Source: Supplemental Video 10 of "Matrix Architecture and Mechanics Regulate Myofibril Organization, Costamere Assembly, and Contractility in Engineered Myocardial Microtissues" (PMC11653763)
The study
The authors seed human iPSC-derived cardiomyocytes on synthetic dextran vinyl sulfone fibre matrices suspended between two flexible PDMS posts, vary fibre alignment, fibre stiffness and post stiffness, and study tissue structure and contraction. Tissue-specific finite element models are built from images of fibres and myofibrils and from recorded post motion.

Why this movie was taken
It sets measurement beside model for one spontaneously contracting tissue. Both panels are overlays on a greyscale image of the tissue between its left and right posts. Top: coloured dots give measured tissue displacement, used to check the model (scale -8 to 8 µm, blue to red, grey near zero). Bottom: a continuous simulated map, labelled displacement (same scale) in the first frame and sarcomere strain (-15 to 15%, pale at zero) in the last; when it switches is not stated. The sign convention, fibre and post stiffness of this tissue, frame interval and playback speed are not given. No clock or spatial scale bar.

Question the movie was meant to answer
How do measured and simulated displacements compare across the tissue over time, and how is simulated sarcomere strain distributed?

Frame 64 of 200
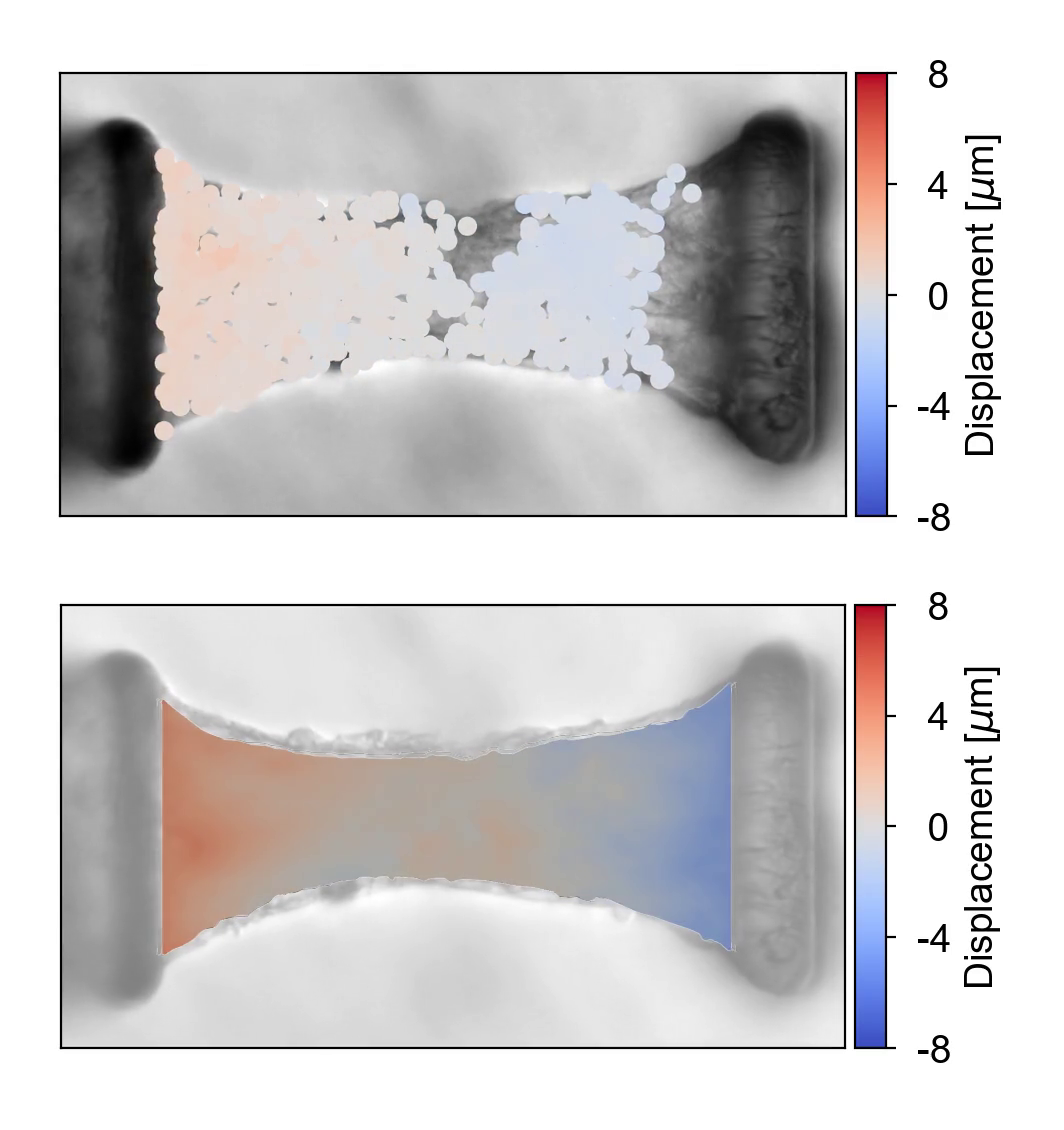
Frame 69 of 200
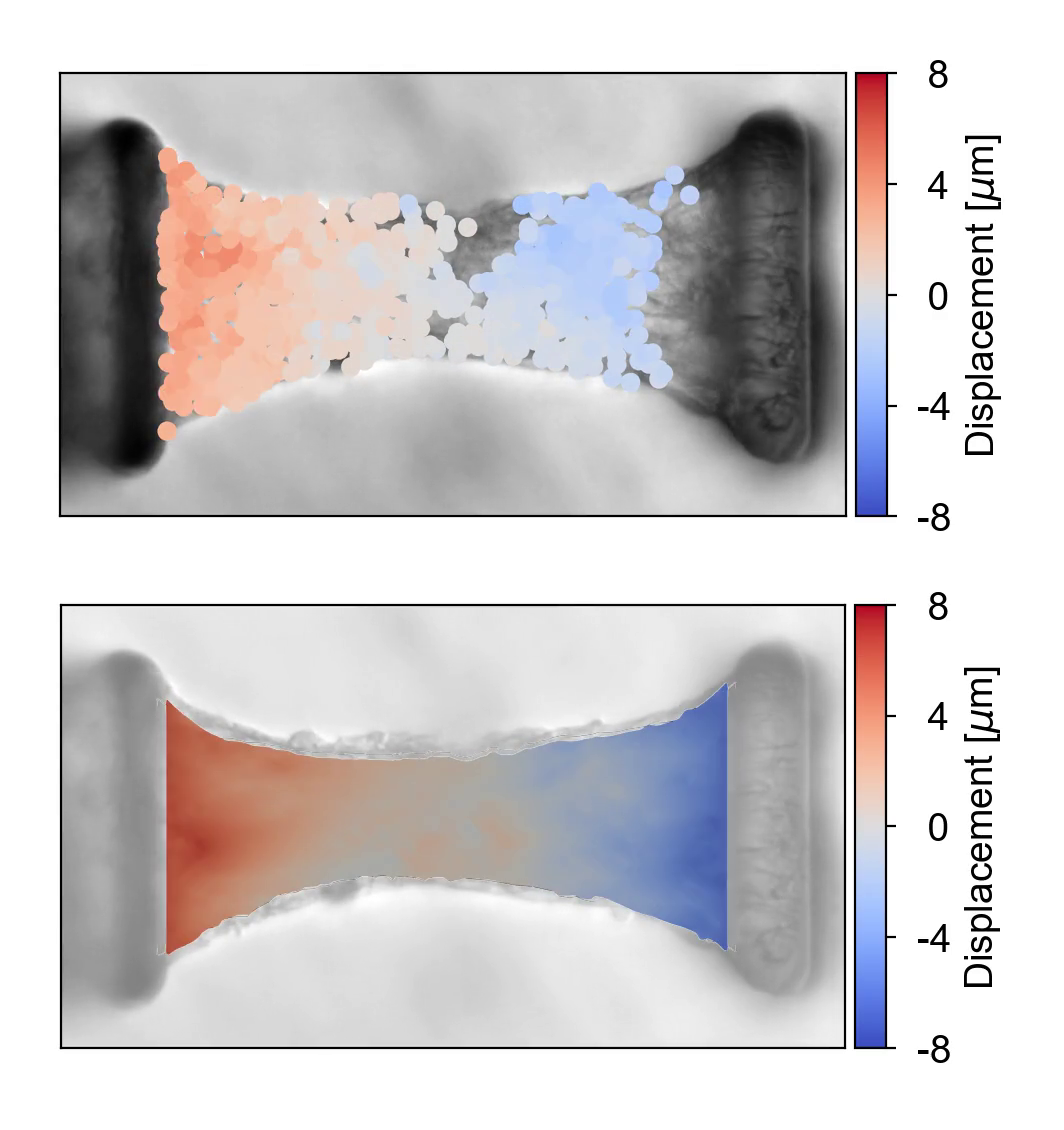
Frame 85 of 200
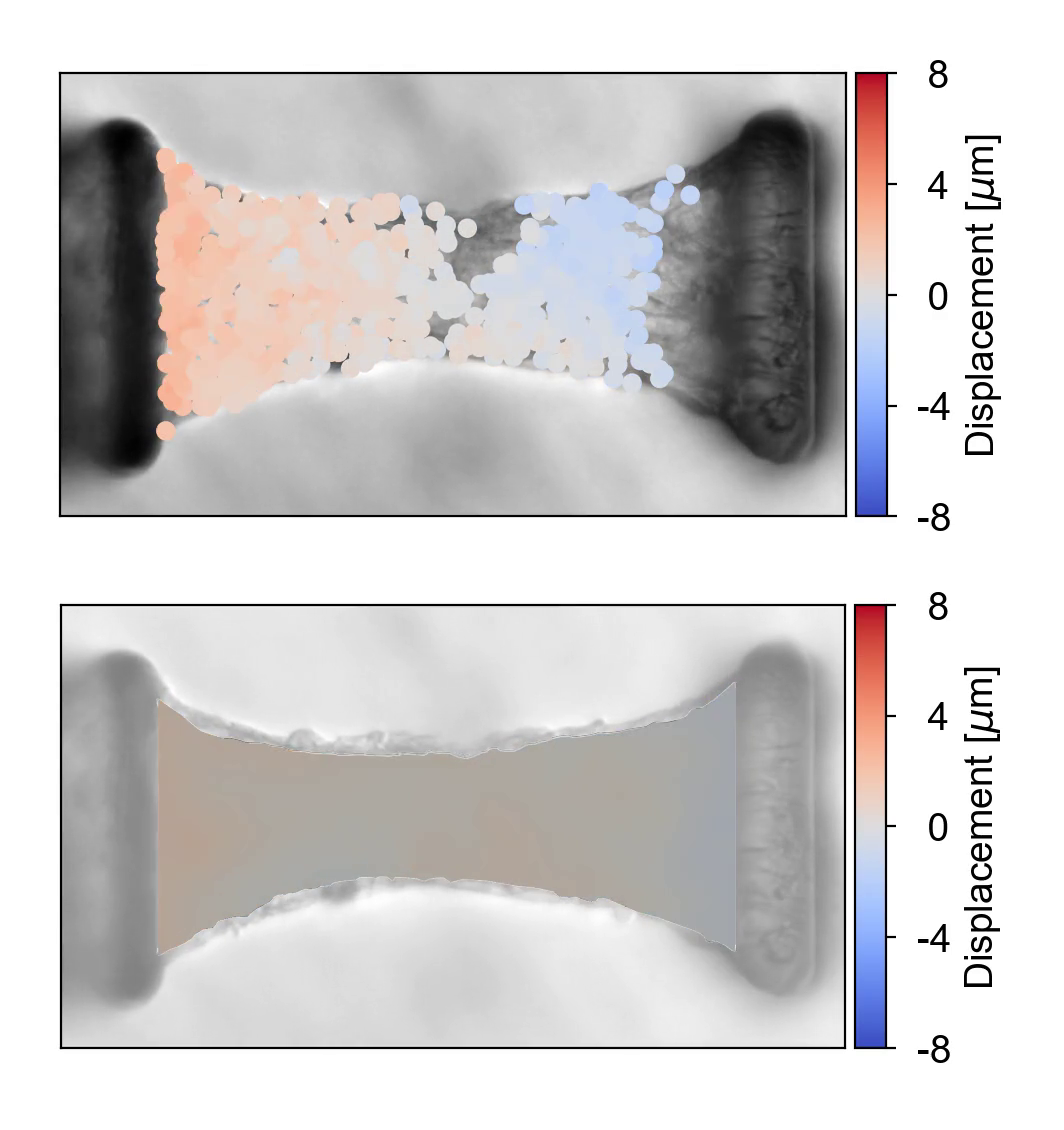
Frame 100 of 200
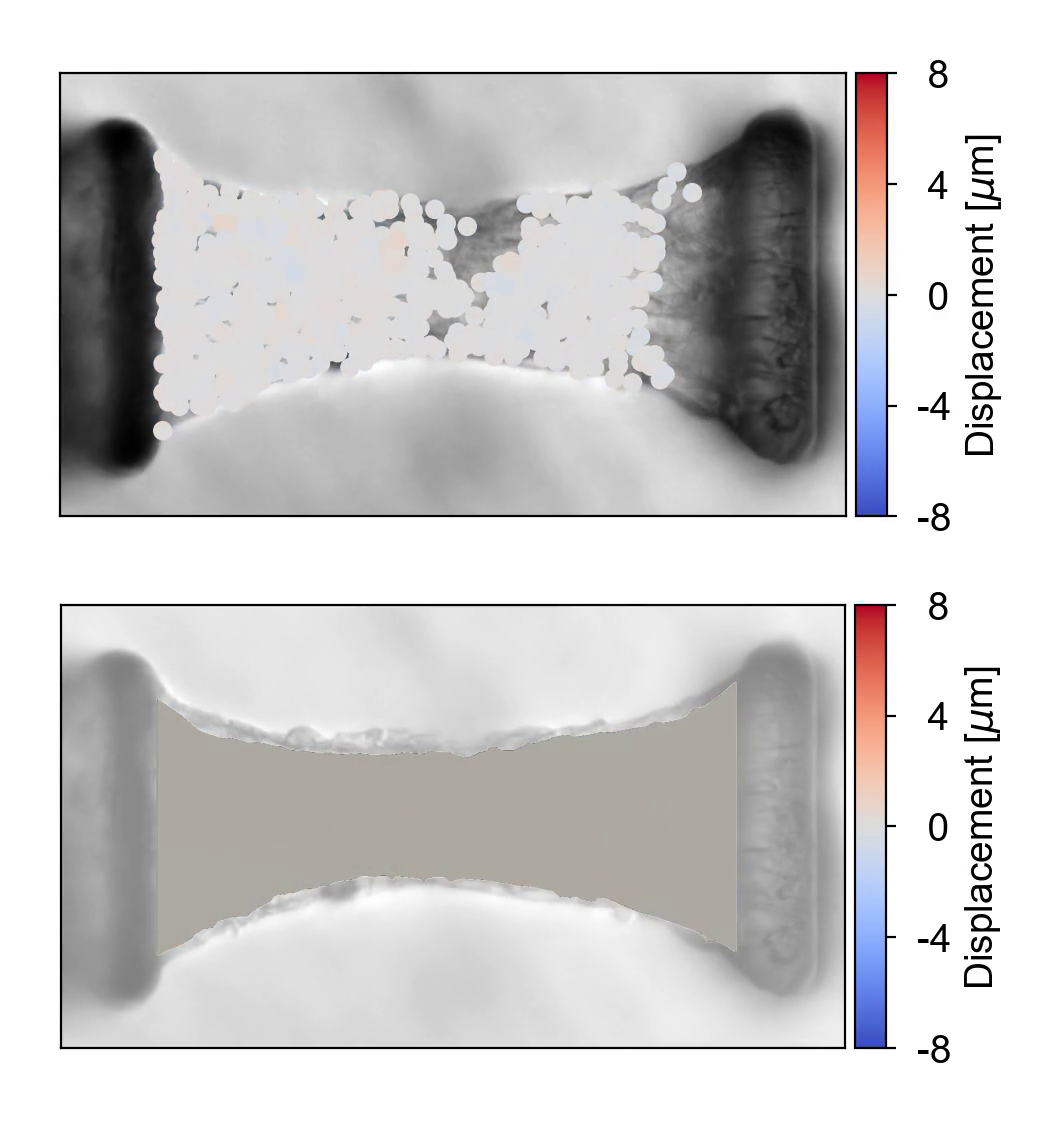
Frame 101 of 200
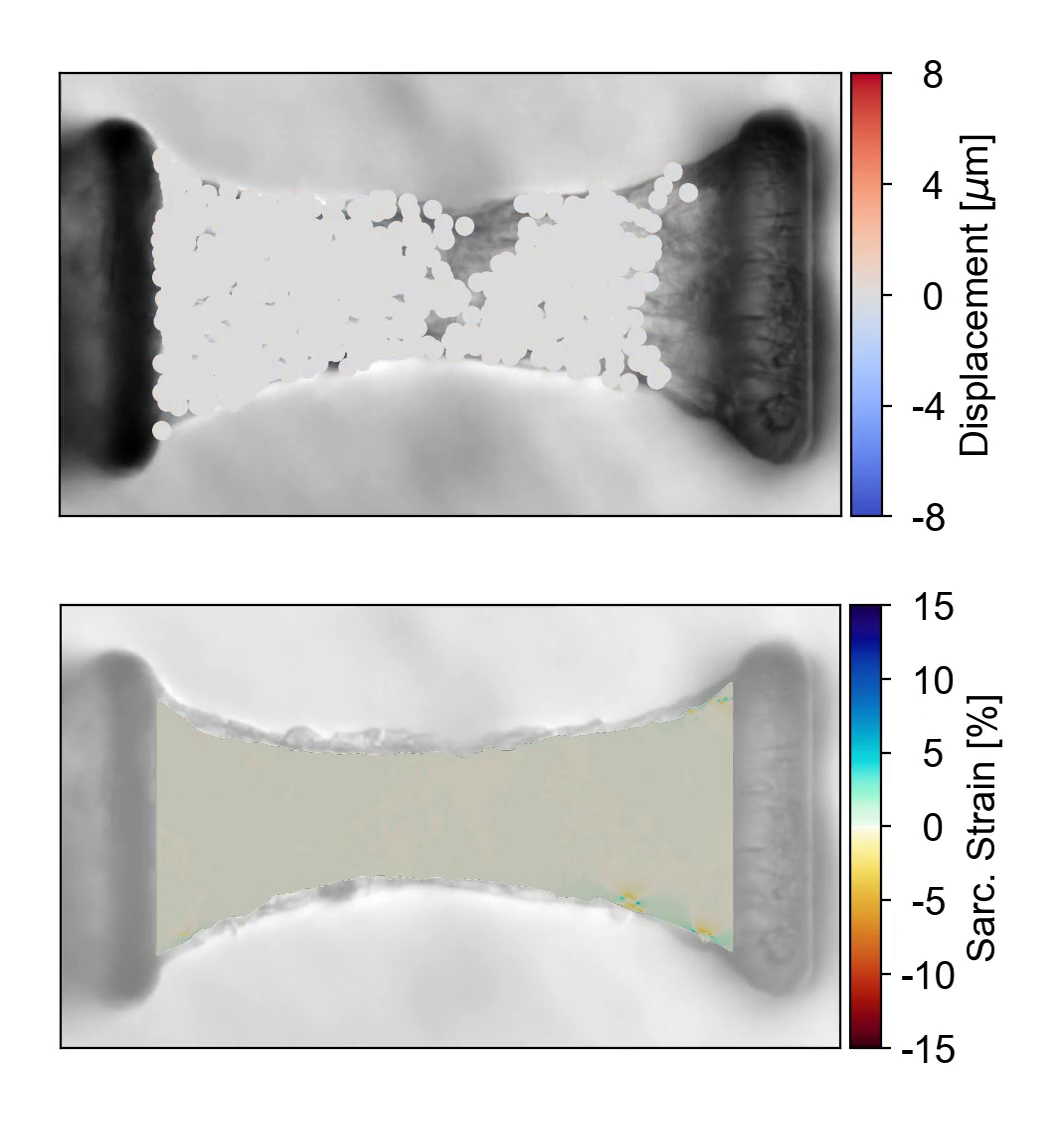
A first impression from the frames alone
The real tissue takes different spatial paths in contraction and relaxation; the model does not. Seen: during the rise, measured displacement peaks just inside the left post and exceeds that at the post edge, so the edge strip is being stretched. From late plateau through relaxation that peak flattens and the post-edge strip moves most. The simulated strain map at frame 135 (falling) closely resembles the one at frame 160 (rising). Inference: cells near the post exchange length internally, through early activation of the interior, slower or later activation of the strip, or viscous matrix. A model whose strain depends only on current activation would miss this. Caution: the loop repeats every 50 frames point by point, so this is one independent beat.

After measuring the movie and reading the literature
Tissue beside one post lags tissue further in
In one beating heart microtissue (2 of 2 beats) the tracked points at the left post lag points further in by less than one video frame, so contraction and relaxation trace slightly different paths, but part of this comes from the edge points themselves and only 1 of 6 tissue ends in another movie shows the same pattern across its width.

What could not be tested comes first: activation timing needs calcium imaging of this tissue, and viscosity needs passive stretch; neither is available. The test that could be run, the same edge-versus-interior comparison in other tissues, mostly went against a general rule: in Video S2 only 2 of 12 edge strips, both at one end of one of three tissues, loop in the same sense in both beats at 26 px; 4 of 12 loop the opposite way.

What is seen is narrower. I decoded the dot colours into micrometres. In 2 of 2 beats of one tissue, points at the left post lag points further in. In the upper half, when the edge has moved 2 µm, the point about 20 µm inside is ahead by 0.75-0.83 µm in contraction but 0.42-0.54 µm in relaxation. The beats are frames 1-50 and 51-100, replayed as 101-200. The simulated displacement has almost no loop (at most 0.007, against about 0.04-0.10 measured in the upper half), and simulated strain at frame 135 matches frame 160 (r = 0.986).

Parts of the description fail. In the upper half the interior peak shrinks but remains the largest until about 1 µm. In the lower half tissue 20 µm inside stays behind the edge throughout.

The cause is not settled. The lag is 0.2-0.65 frame, and the dots run about one frame behind the image. With that corrected and the brightfield-tracked post as reference, the loop 20 µm inside drops from about -0.05 to about -0.015, and edge dots gain a loop of opposite sign. So part of the effect is edge dots lagging the post they touch. Against my reading, deeper tissue keeps about -0.05; a correction of 1.2-1.3 frames would restore the near loop; bare tissue at the lower right leads its post by 0.35-0.4 frame; and one S2 end agrees with the main movie. Sub-frame asynchrony along heterogeneous tissue, plus an edge-tracking share, fits best. A passive viscous strip predicts the opposite sign if deflection reads force.

The model result is expected: the paper describes a hyperelastic model fitted to post motion. I found no loop in the passages searched, Figures 1, 2 and 4, or the supplement legends. Spatial asynchrony is already quantified over 670 tissues of this platform (PMC13492994). What is left is a small repeatable lag in one tissue. Raw video of many beats with calcium imaging would decide it.

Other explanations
1. Interior cells activate before the post-edge strip, or the strip relaxes late (about 25%). For: interior leads on rise and fall in 2 of 2 beats; upper 50-70 px half-rise 15.6-15.7 versus 16.5-16.6, half-fall 33.1 versus 33.5-33.6 frames; lower right of the main tissue and 1 of 6 S2 ends agree. Against: smaller loop against an independently tracked post; opposite sense in 4 of 12 S2 strips. Deciding test, calcium imaging of this tissue, does not exist in these files.
2. Passive viscous strip (about 3%). It should be stretched less on the rise and more on the fall at equal force; the upper half shows the reverse (0.75-0.83 versus 0.42-0.54 at edge = 2 µm). Assumes post deflection reads force. Passive stretch under myosin inhibition was not available.
3. Post deflection lagging force (PDMS or fluid damping), so that any elastic strip seems to lead (about 7%). Right sign in the upper half; not tested directly. Opposite senses at the two ends of the 0.68 kPa tissue argue against it.
4. Tracking drift (about 5%). Beat-end residual SD 0.165 µm, mean 0.04 µm, small against the roughly 0.3 µm difference at mid-fall.

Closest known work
Nearest: PMC13492994 (opened by search words): 670 microbundles on fibroTUG posts filmed at about 65 Hz; strain-peak asynchrony in frames and a global synchrony index; states that peak strain need not occur at the same frame at all locations. Same: platform, brightfield tracking, timing differences across a tissue. What is left as new: only the edge-versus-interior displacement loop set against a model, in one tissue; the passages read have no such loop.
PMC10965069 MicroBundleCompute (opened): tracking with a new baseline at each beat because of drift; heterogeneous deformation, synchrony or lack of it between subdomains. No loop in the passages read. That this tool made the movie's dots is inference.
PMC9299844 (opened): hiPSC-CM monolayers; its model has strong cells shortening while neighbours stretch. Same: internal length exchange. Differs: 2D, and multiphasic on rigid, not flexible, substrates.
PMC10938557 Jilberto et al., the model paper: not in the open collection, not read.

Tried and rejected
One repeated beat: rejected, two beats then a replay. Raw post-pixel differences did not separate the beats; I attribute this to compression noise. Background control: a featureless patch wandered by up to about 0.5 px, so post tracking may carry a bias that this control cannot exclude. Peak frames of the two beats differ by SD 0.86 µm pixel by pixel (r = 0.96), unexplained (perhaps dot overlap), so only bin averages are used. Lower-half loop against the post depends on the post reference: -0.010, -0.006 with the whole post, +0.010, +0.027 with its lower half. Simulated versus measured timing: simulated colours saturate near the post, so threshold times are unreliable; the loop test survives a monotone scale. A check compared S2 interior with the post rather than an edge strip, and some of its blocks lay on the post or matched weakly (correlation 0.55-0.56); replaced by a check. A colour decode gave no output. The central dot-free gap moved too little. The block at x 602-630 overlapped dots (inference) and lagged by 1.1 frames; not used.

